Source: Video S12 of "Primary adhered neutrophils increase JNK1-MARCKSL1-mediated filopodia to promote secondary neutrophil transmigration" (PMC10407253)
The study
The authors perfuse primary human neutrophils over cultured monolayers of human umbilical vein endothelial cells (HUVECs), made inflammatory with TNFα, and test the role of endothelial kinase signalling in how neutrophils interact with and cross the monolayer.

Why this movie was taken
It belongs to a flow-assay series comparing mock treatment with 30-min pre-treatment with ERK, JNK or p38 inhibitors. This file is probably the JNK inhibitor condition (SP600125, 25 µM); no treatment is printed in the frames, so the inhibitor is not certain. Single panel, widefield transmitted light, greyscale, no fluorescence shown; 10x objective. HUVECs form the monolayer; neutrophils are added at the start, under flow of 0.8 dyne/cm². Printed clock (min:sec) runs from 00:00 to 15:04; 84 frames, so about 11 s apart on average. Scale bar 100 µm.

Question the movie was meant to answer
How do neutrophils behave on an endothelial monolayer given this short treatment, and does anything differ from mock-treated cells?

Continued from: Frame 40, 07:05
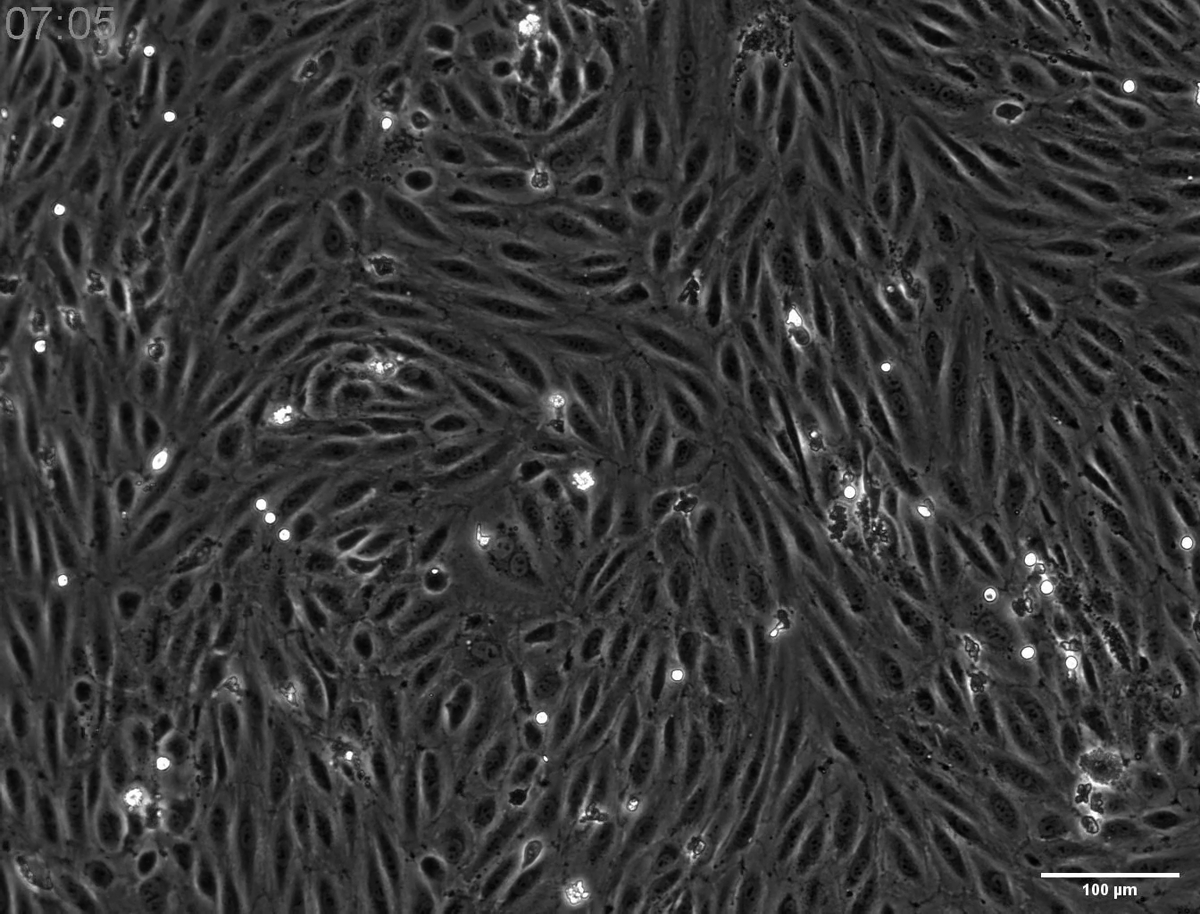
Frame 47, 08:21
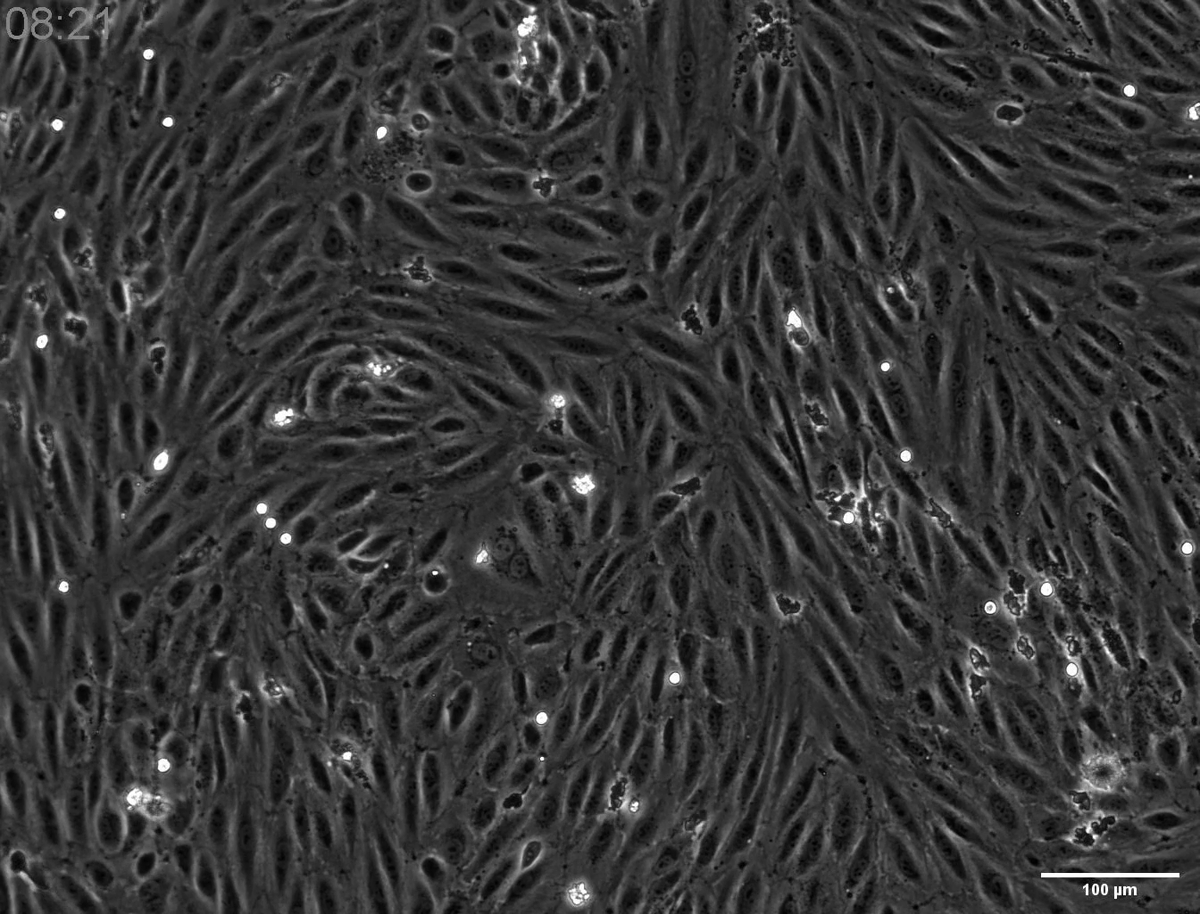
Neutrophils are still being sorted between crossing and release, and crossing is quick once it starts. Near the irregular endothelial cells, one elongated neutrophil lost its brightness within about 30 s, stayed dark and then stretched between endothelial cells. Another remained round until 07:59 but was dark and lobed by 08:21. Delay therefore lies mostly before crossing, probably in polarising or finding a junction. The crawler with the trailing remnant was fully dark by 07:16 and has stayed so, strengthening the case that it crossed.

Round neighbours fared differently. One long-held cell let go, slid about 35 µm and was gone by 07:59. A newcomer moved downstream in uneven steps, between about 0.5 and 2 µm/s, as if its bonds kept breaking and re-forming; it has not arrested.

The mid-sheet neutrophil is compact and bright again, so its apparent crossing stalled or was only flattening. About 22 compact bright cells remain, the trio still fixed. The first granular endothelial cell has become a pale, rounded body, probably detaching or dying, and no hole is visible beside it.

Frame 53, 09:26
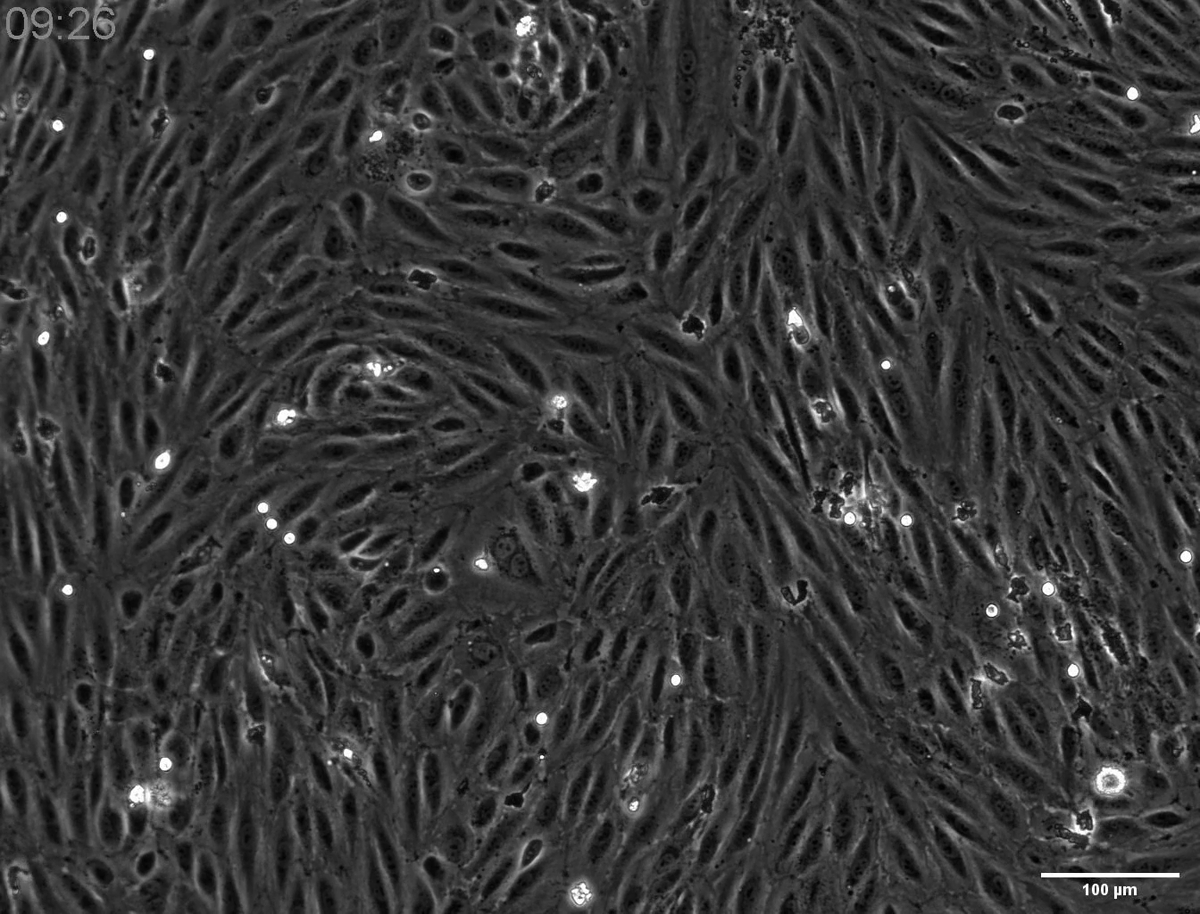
The system has moved from mass crossing to dispersal, with a slow-to-cross remainder left on top. Compact bright neutrophils still number about 20-22, and I see only one clear new conversion. A round cell far upstream, bright until about 08:54, was dark and lobed by 09:26, so late diapedesis is still allowed and again brief once begun.

The already-dark neutrophils keep changing lobes and travelling in different directions. One stretched and moved about 19 µm sideways, and another moved about 10 µm upstream and became curved, fitting actin-driven crawling beneath the sheet.

The roller is still not held: what is probably the same cell went about 47 µm downstream, in steps of 4-7 µm per frame with one jump of about 20 µm. Its bonds therefore probably keep breaking and re-forming without firm β2-integrin hold. The trio stays fixed.

The first granular endothelial cell, pale and rounded at 08:21, became a bright, sharper ring and slipped about 8 µm downstream, so the cell that filled with vesicles before neutrophils reached it is now probably dying. No gap is evident.

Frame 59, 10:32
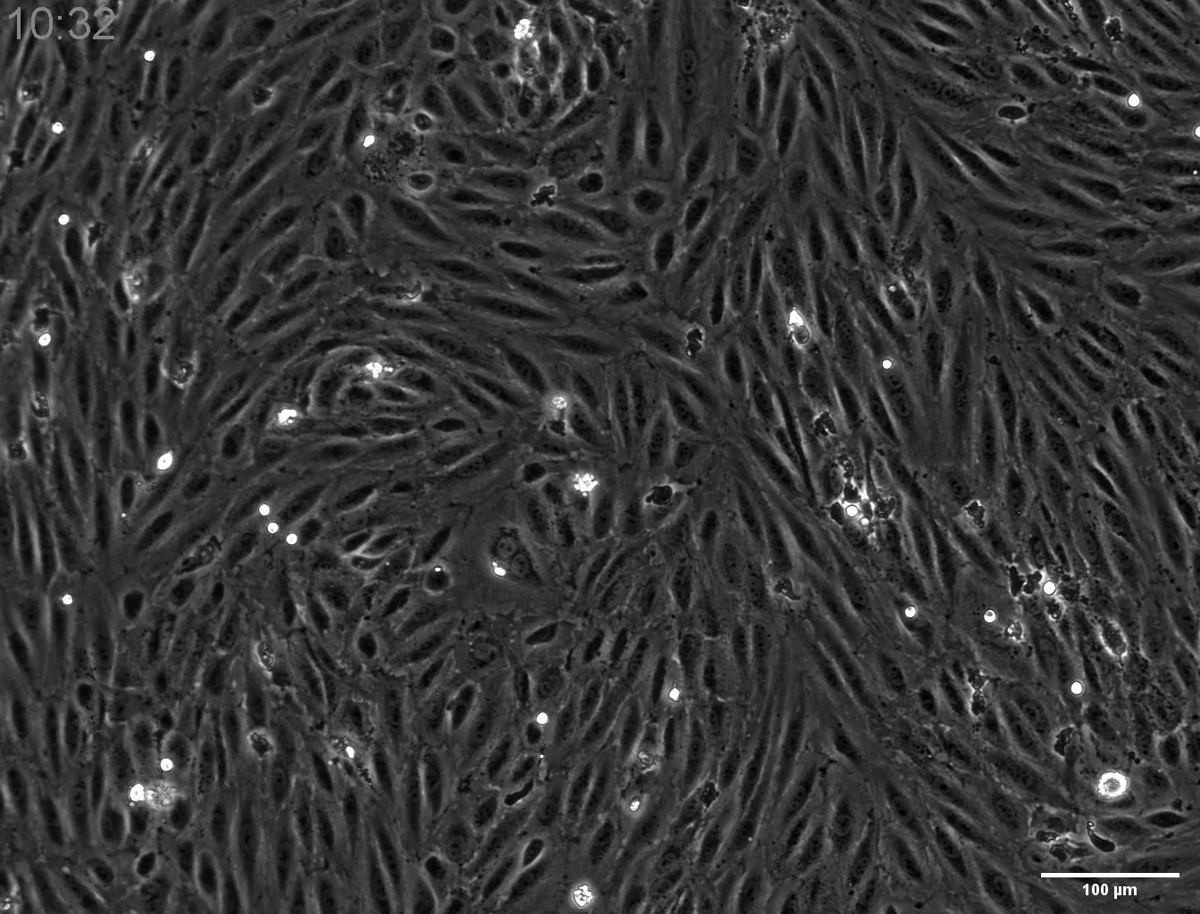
The remaining surface neutrophils are now mostly failing to progress, while those probably beneath the endothelium keep migrating. I see no clear new crossing, and compact bright cells still number about 20. The trio stays fixed, but flow is testing others. One neutrophil held until about 09:59, then crept roughly 13 µm downstream while still round; another, near the field's edge, was gone by 10:21. Weakening bonds fit both.

The roller travelled about 66 µm, including one 30 µm step, then slowed to 2-3 µm in the last 11 s. Given its earlier slips, I wouldn't call that arrest yet.

The neutrophil beside the large endothelial cell lengthened, rounded and lengthened again while moving about 13 µm, mostly across the flow. It is therefore probably crawling on top, and its earlier dimming was more likely flattening than stalled crossing.

Dark neutrophils still stretch and travel, one about 20 µm downstream. Two now adjoin a bright, fixed neutrophil, by chance or through local attraction. The sheet remains continuous.

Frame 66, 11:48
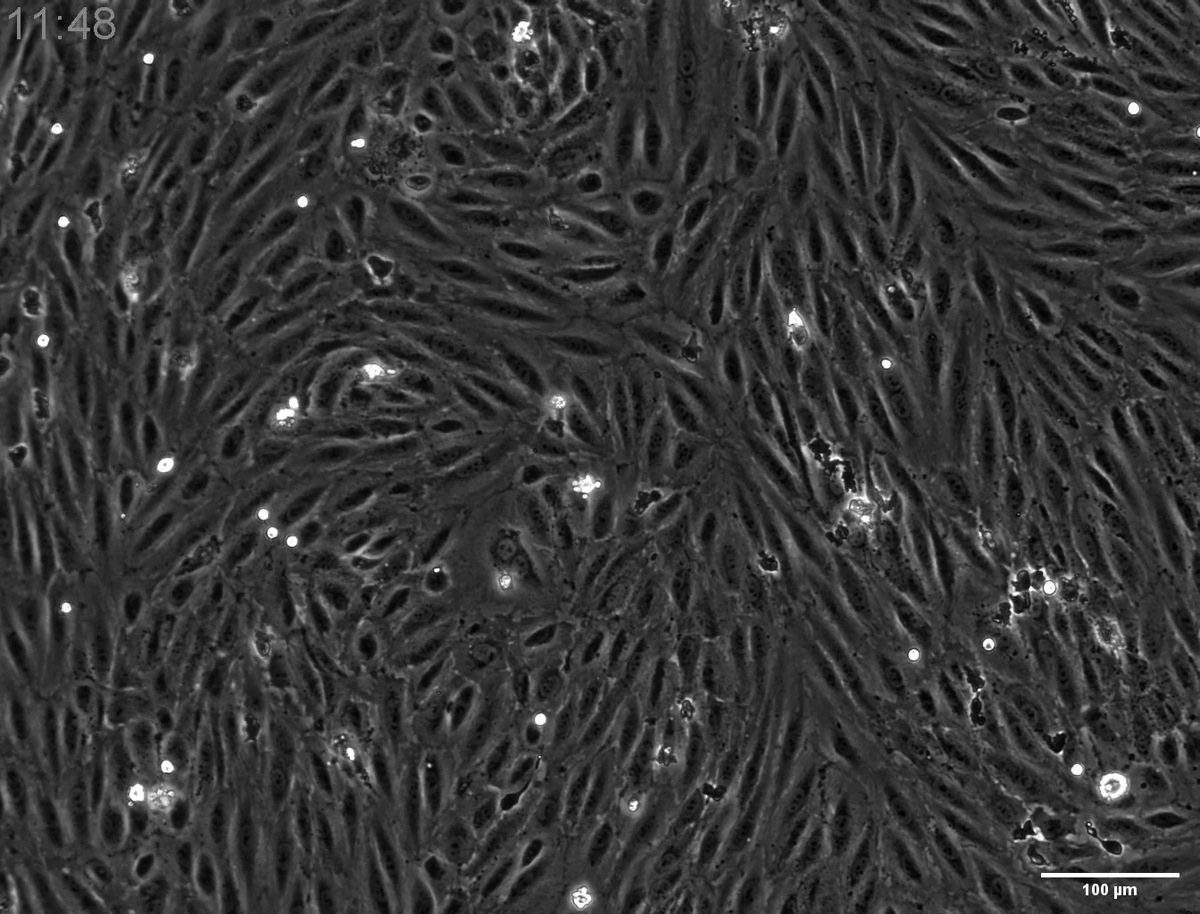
The slow-to-cross remainder is not wholly stalled, so "mostly failing to progress" was slightly too strong. One neutrophil stretched by 10:43, was still bright at 10:54, then was dark by 11:15 and has stayed so, fitting late diapedesis after polarisation. A round one among dark neutrophils became flat and mottled over the same period; crossing, spreading or damage could explain that.

Weak attachments still fail. One neutrophil crept about 10 µm, then jumped about 46 µm in the last 11 s, near 4 µm/s. Two others slid about 20 and 30 µm while round, in uneven steps, as if adhesive bonds were breaking and re-forming. A few newcomers passed after 11:15, and one slowed to about 1 µm/s, so the endothelium still captures late in the assay. Compact bright cells therefore remain near 20.

The trio is fixed. Dark neutrophils keep crawling, one probably about 30 µm diagonally upstream. Beside the right-hand group of irregular endothelial cells, another granular endothelial cell rounded up and brightened by about 11:04, so endothelial damage is spreading to more cells, yet the sheet shows no lasting gap.

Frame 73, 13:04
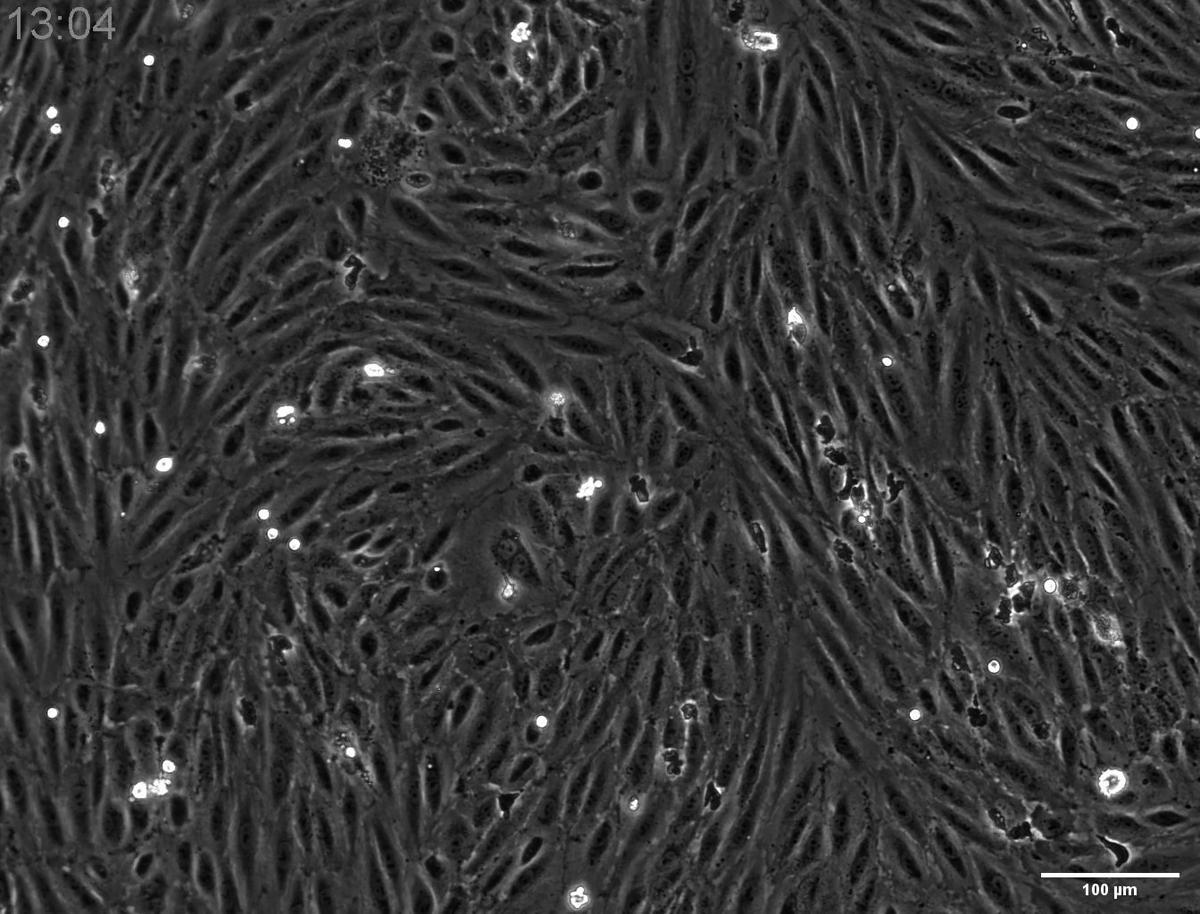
The endothelium is now turning over its surface neutrophils rather than sending more across. I see no clear new crossing, and compact bright cells stay at about 20 because late captures replace losses. One newcomer has held since 12:10, another neutrophil slid about 15 µm, then 3-4 µm, and was nearly still by 12:43, and a third joined a fixed cell by 12:53. Arrest is therefore still possible, probably through β2 integrins.

Holds also fail gradually. One round neutrophil crept 1-2 µm per frame until 12:21, then reached about 1.4 µm/s, as if its last strong bonds were giving way. Its neighbour crept about 15 µm and stalled. The trio is nearly fixed.

The endothelial cell that filled with vesicles at the upstream edge drew in within about 20 s and became a bright, blebbed ring by 12:32, probably dying. Another granular endothelial cell upstream is still spread; beside it an elongated bright neutrophil moved about 9 µm across the flow, probably crawling on top. Dark neutrophils keep migrating: one narrowed and travelled about 19 µm upstream, and a cluster beside the irregular endothelial cells is spreading apart. No persistent gaps are evident.

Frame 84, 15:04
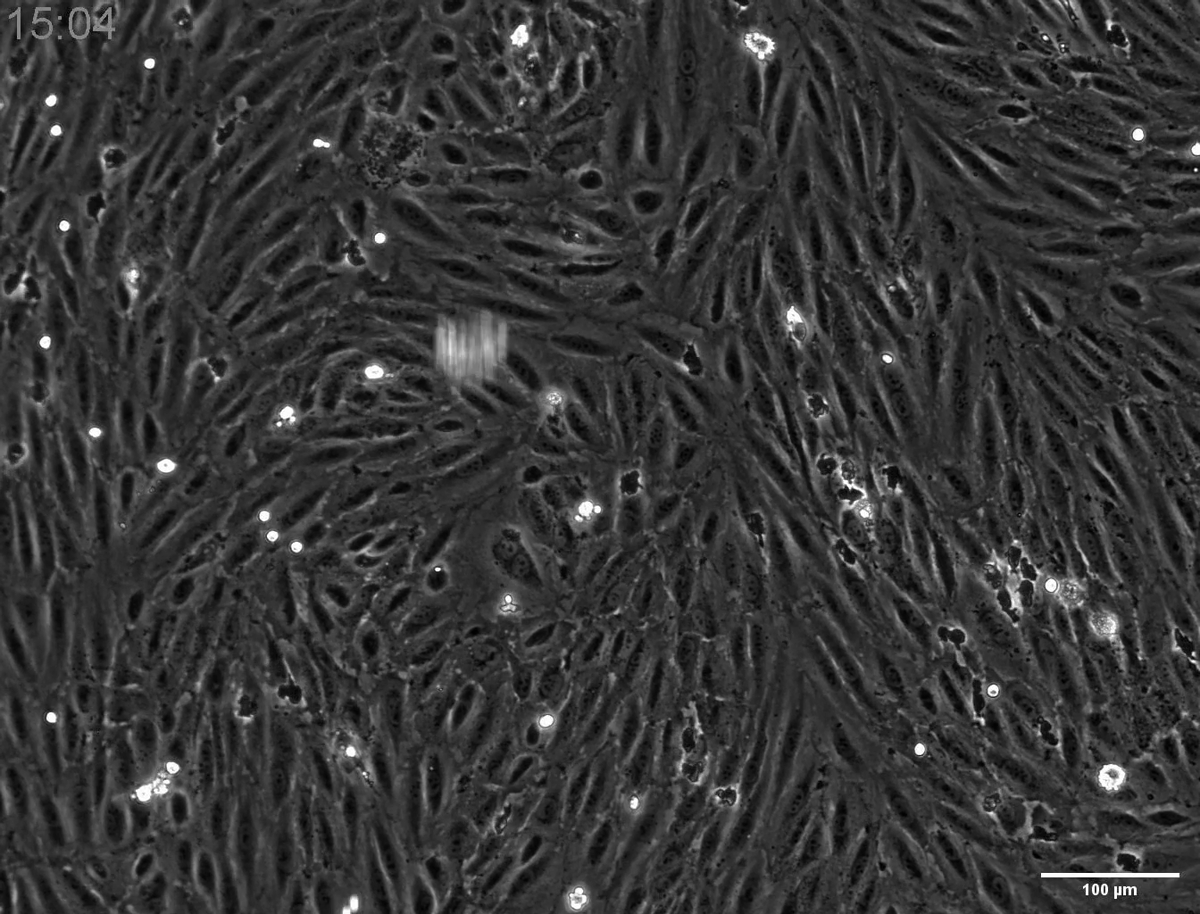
The system ends in a slow steady state, with no clear new crossing in these two minutes. About 20-22 compact bright neutrophils remain, nearly all the same cells, including the fixed trio. Some still have working motility: the elongated one beside the still-spread granular endothelial cell crept steadily about 16 µm across the flow (8 µm/min), and one of a touching pair moved about 9 µm upstream. Both fit integrin-supported crawling on top, so failure to cross isn't simply immobility. Another slid about 24 µm downstream, slowing from 0.5 to below 0.1 µm/s, as if re-anchoring. A late arrival near the trio stayed under 22 s.

Dark neutrophils keep changing lobes, one travelling about 14 µm upstream. A mid-sheet cell that was already blebbing before neutrophils arrived slipped about 15 µm, and a large blurred clump, possibly detached cells, swept past at the end. Three other endothelial cells that had turned granular now sit rounded and bright, while the sheet shows no lasting holes.

If this is JNK inhibition, capture, arrest, crossing and migration beneath the sheet all remain possible; their rates can't be judged from this movie alone.

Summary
The TNFα-inflamed endothelium captured flowing neutrophils, let many cross quickly and retained a minority on its surface. A confluent sheet at 00:00 met its first neutrophils at about 01:27. Capture rose steeply from 01:49 to about 70 cells by 02:54-03:05. Rolling, slipping and release alongside stable holding fit reversible selectin bonds giving way to β2-integrin arrest, although no molecules were visible. Held cells polarised from about 02:21-02:54. From 03:38, and clearly by 04:21-05:16, many lost their bright caps and became dark, lobed bodies. They probably fed themselves through the sheet, often within about 30 s, then crawled beneath it in several directions, even against flow. Compact bright cells fell to 20-25 by 07:05-08:21 through crossing and detachment, then stayed near 20 as late captures offset losses. The last clear conversion was at about 11:15. Meanwhile several endothelial cells filled with dark vesicles, the first from 01:38, and three of them later rounded up. The sheet kept no lasting visible holes, which fits, but doesn't prove, local sealing.

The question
The movie shows that the treatment, probably JNK inhibition, permits capture and arrest (02:10-02:21), shape change and probable crossing (03:38-05:16), and continued migration of dark neutrophils (08:21, 15:04). JNK activity is therefore not absolutely required for these steps, if that is the inhibitor and it worked.

Set against its companion movies, the clearest difference is in how many neutrophils were held. Counted the same way, compact bright cells peaked at about 74 here, against about 150 in the probable mock movie (S10), 207 in S11 and 145 in S13. Slow neutrophils passing close to the surface during the arrival period were less reduced (about 137 sightings, against 183, 151 and 169), so a shortage of supply probably doesn't explain all of it. That fits weaker capture or arrest. Once held, cells left the bright surface pool at least as readily: about 35% of the peak remained 5 min later, against about 67%, 51% and 48%. This gives no sign of blocked crossing, although loss by crossing and by detachment can't be separated. These are single fields with no matched cell counts, so the comparison is suggestive. Transmitted light also cannot fully separate a neutrophil beneath the endothelium from one flattened on top; persistent darkening with later migration is the best evidence here.

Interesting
1. Some neutrophils adhere for minutes without crossing. A trio remained round from 03:38 to 15:04. I called it fixed, but its members drifted about 9-17 µm downstream over that time, so weak anchorage or movement with the endothelium is likely. Poor chemokine activation is possible. Confidence: high for persistence, low for cause. Test with β2-integrin activation reporters, chemokine blockade and fluorescent endothelium.

2. Neutrophils repeatedly gathered and darkened beside the irregular endothelial cells. At 03:05 about 13 of 74 lay in these two patches, where an even spread would give about 3. This could mark an adhesive, easily crossed patch, or neutrophils recruiting one another. Confidence: moderate for clustering, since the patches were picked by eye, low for mechanism. Map ICAM-1 and VE-cadherin, and block LTB4 signalling.

3. At least four endothelial cells filled with dark vesicles. The first did so from 01:38 to 01:59, before any neutrophil sat on it, and was a bright ring by 09:26; two more rounded up by about 11:04 and 12:32, and a fourth was still spread at 15:04. Neighbours may seal the sheet during cell death. Contact with neutrophils cannot have started the first case; TNFα, the inhibitor or flow might have. Granular and rounded cells are also present in the probable mock movie, so this is not clearly a drug effect. Confidence: high for the sequence, low for cause. Test with annexin V, a junction marker and neutrophil-free and vehicle controls.

